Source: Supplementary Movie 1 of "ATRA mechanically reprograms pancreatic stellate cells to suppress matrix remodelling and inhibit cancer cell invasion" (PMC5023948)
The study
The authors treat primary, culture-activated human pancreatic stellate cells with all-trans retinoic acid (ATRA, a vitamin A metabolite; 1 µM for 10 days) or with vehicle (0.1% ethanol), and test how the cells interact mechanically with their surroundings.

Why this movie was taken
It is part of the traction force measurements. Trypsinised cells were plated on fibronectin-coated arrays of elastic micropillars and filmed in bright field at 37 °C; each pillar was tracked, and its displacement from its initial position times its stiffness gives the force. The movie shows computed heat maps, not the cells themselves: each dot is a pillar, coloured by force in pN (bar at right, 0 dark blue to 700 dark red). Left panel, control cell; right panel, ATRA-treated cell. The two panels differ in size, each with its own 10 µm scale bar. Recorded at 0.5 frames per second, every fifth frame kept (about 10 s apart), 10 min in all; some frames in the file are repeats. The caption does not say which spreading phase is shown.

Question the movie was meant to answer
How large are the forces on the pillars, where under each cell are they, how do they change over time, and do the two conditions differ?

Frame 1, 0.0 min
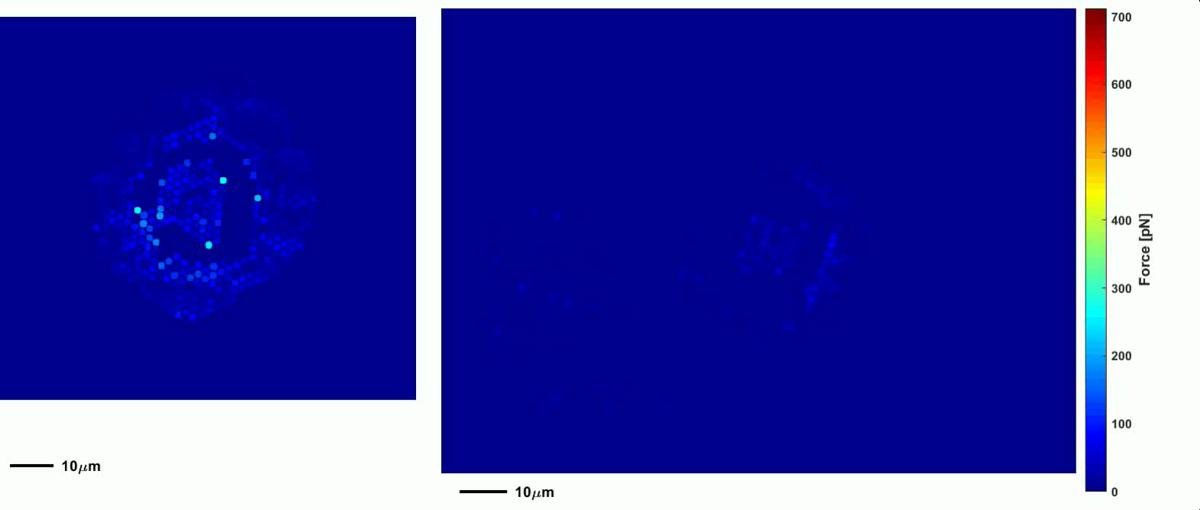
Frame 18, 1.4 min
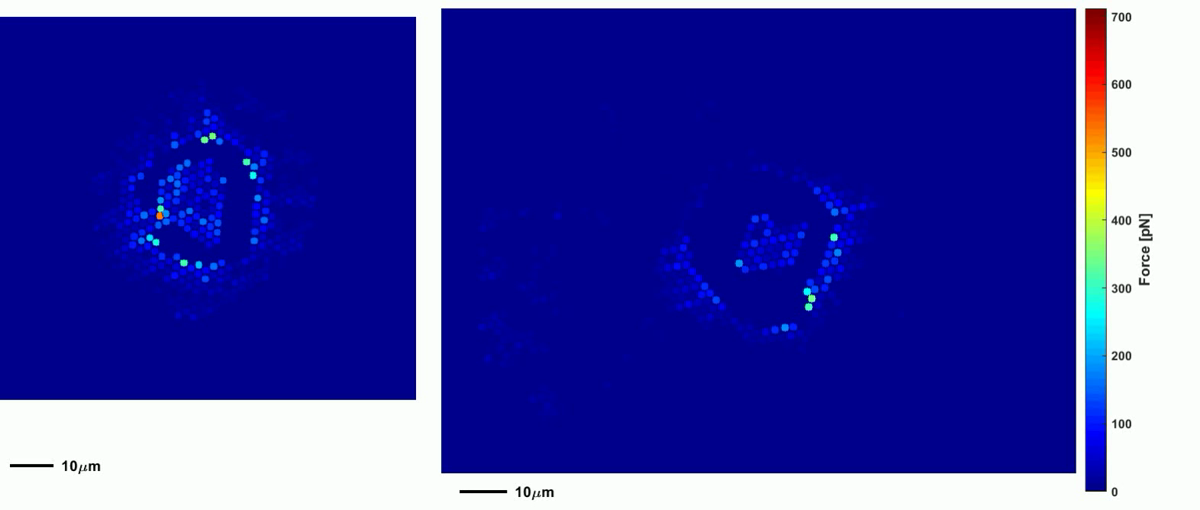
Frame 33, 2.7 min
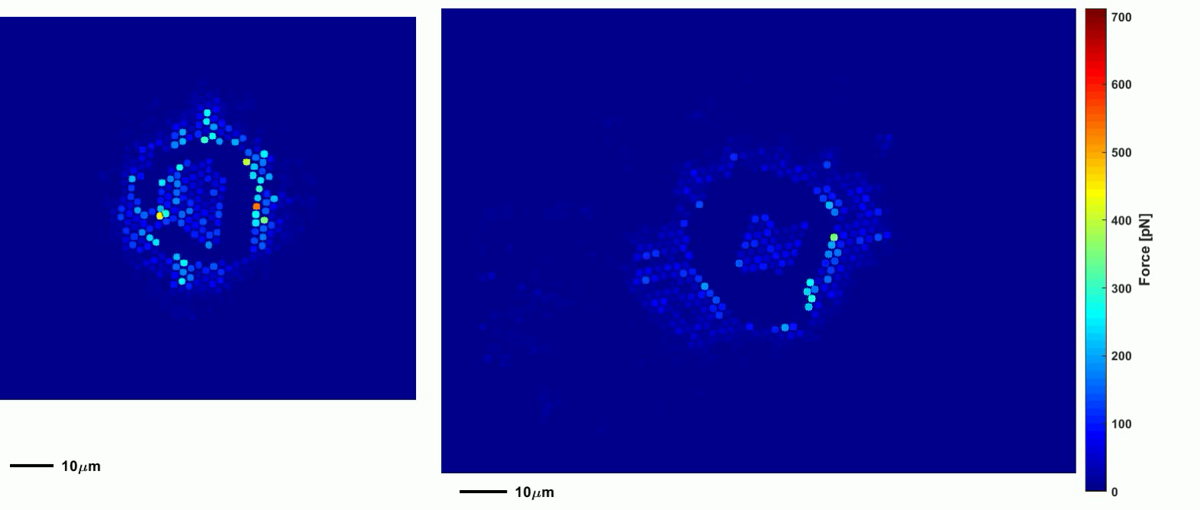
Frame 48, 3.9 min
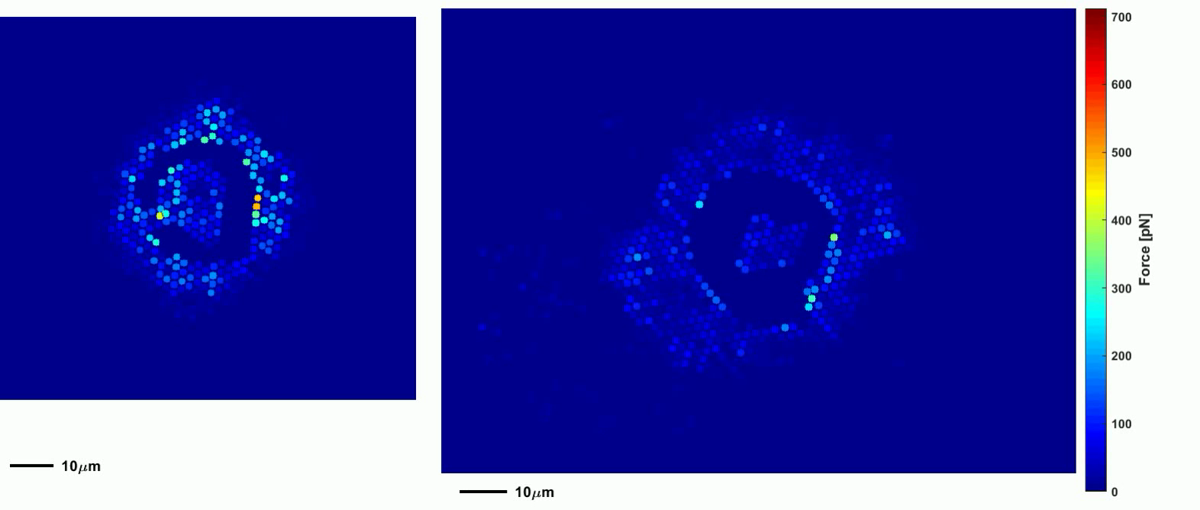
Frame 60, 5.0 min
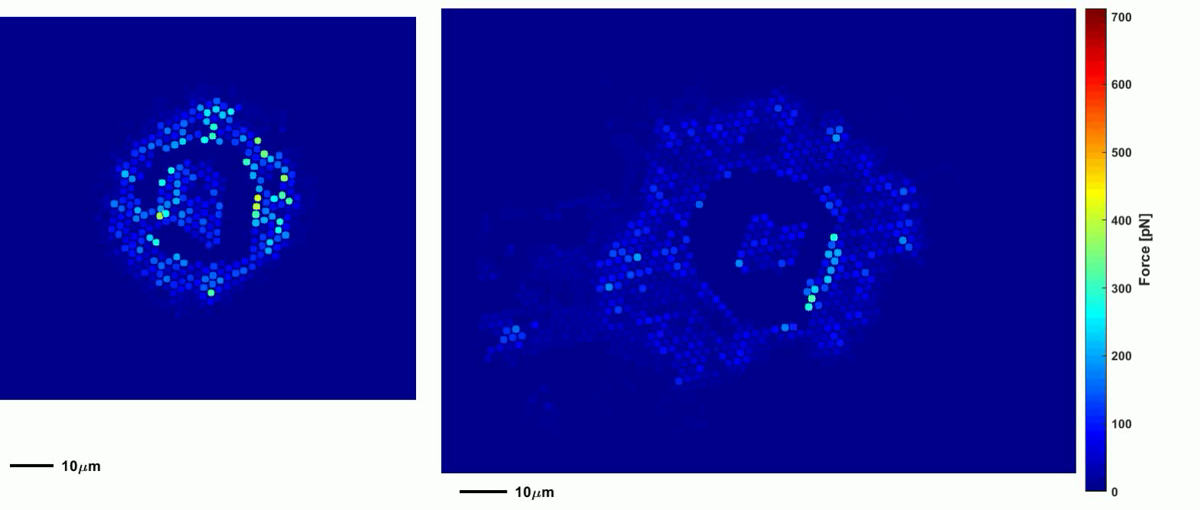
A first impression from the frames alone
The final high-force rim of the control cell forms about where a weak outer zone had faded ten minutes earlier. Seen: at 0.0 min weakly deflected pillars surround the control cell out to roughly 50 µm across. This zone fades by about 1.5-2 min as load concentrates in a ring near 35 µm. The strong rim then moves outward and, by eye, ends at nearly the same outline (about 48-50 µm). Inference: the cell may have probed or covered this area early, with thin weakly attached lamella or filopodia, withdrawn or slackened, and then re-advanced under high tension. The outward movement would then be consolidation of explored ground rather than first spreading. Alternatively, the zone is tracking noise, a focus effect or a reference-position offset.

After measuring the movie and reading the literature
Early faint zone matches plotted pillar selection
In the one untreated cell shown, a faint early halo of slightly bent pillars does lie where the strong rim later forms, but the movie appears to draw only a chosen set of pillars ending at that final outline, so the match does not show that the cell explored the ground and came back.

This rests on one control cell; raw bright-field frames and displacement directions are not available, so cause is untested.

Seen: at the start, weakly deflected pillars surround the control cell. At frame 2 the 203 outer pillars have a median of 12 and an upper quartile of 25 pN, about 9-18 nm. Their mean falls from 17.9 to 4.0 pN by 2.7 min while inner-ring force more than doubles. Pillars loading after 6 min then reach a median of 157 pN. The first reader's coincidence of outlines is also real: with the final set defined only from frames after 4 min, 403 of 418 early lit sites fall inside it, 15 are immediate neighbours and none lie further out. Overlap (0.76) beats the best circle (0.67) and every rotation tried (0.66 at most).

Inferred: the likeliest reason is that the map draws only a fixed set of pillars. Of 2101 lattice sites, 1445 never exceed 5.7 pN in ten minutes, and a straight-edged annulus near the centre stays empty. At 2.5 min, 41 of 144 plotted pillars well beyond any load still exceed 5 pN, against 0 of 366 unplotted sites nearby. In the ATRA panel the counts at frame 2 are 50 of 1121 and 2 of 1129. The paper's maximum-force maps show similar outlines and blank annuli.

Against this: no mask is mentioned in the Methods passages found. Most far ATRA pillars in the set are dark, so a set bounds the signal but does not create it. A true footprint would match as well, and the colour floor hides weak signal, so the sharp early edge proves little.

The faint signal itself is above scatter and persistent. It fades everywhere together: one pattern times one decay explains 89%. Half-time does not depend on radius (rho 0.05, n = 82), although the same kind of test detects the later advance (rho 0.63, n = 182). This speaks against an edge withdrawing inward, over a narrow range of radii. Early force does not predict final force on the same pillar (rho 0.03). A reference or settling offset is preferred; a lamella slackening in place is possible, especially at the bottom tip (up to 90 pN).

The nearest opened papers already describe early contacts consolidated by an advancing edge and low-force then high-force spreading. The movie's bar gives a 1.55 um pitch against a stated 2 um, so micrometre values may be about 29% low.

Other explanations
1. PROBED, WITHDREW, RE-ADVANCED (about 8%). For: above jitter, specific match to the late set, 50-90 pN at the bottom tip. Against: an edge withdrawing inward should clear outer pillars first; half-time against radius rho 0.05, p = 0.66, n = 82. The same kind of test detects the later advance: rho 0.63, p = 2e-21, n = 182. The early values cover a narrow radius (about 16-20 um), which weakens the null.

2. THIN LAMELLA PRESENT FROM THE START, SLACKENING IN PLACE, THEN RE-TENSIONED (about 30% for the faint signal). For: simultaneous fade; neighbour correlation 0.43; load under the cell already at frame 1; outer overlap better than a circle. Against: no force memory; no cell image; shifts about 15 nm.

3. RANDOM TRACKING NOISE (about 5%). Against: frame 2 to frame 9 pattern correlation 0.85.

4. RIGID STAGE DRIFT ALONE (about 2%; other offsets are in the preferred reading). Against: sector medians range from 1.6 to 30 pN and a linear gradient explains 30%. Optical shadow or focus change cannot be tested without raw frames.

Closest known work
Nearest opened: PMC4167701 (Hu 2014, passages): filopodia adhesions in spreading fibroblasts are overrun by the lamellipodium and mature when it cycles or pauses, which is the first reader's idea of consolidating explored ground. Differs: integrin imaging, no pillar forces.
PMC2581916 (Dubin-Thaler 2008, opened, passages): early blebbing, a low-traction middle phase, then high force with periodic contraction. Differs: cell edges imaged; no early outline compared with a later rim in the passages read.
PMC5023948 (source, opened): same cells and final rim, no early zone.
PMC10154384 (listing only, not opened): RAR-beta and MLC-2 in pancreatic cancer cells.
Left as new: only the description of a faint early zone in one cell, probably not biology.

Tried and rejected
Plotted set defined from all frames: partly circular, so repeated with late frames only, same result. 'No better than a circle': rejected, the match is better than circles, rotations and rescalings. Edge sharpness as proof of a mask: not decisive because of the colour floor. Edge withdrawal: null with a positive control. Force memory: null. Uniform drift alone: uneven by sector. Frame-1 block artefacts: avoided by using frame 2. Searches on reference artefacts, bright-field tracking noise and local contractions found nothing close.

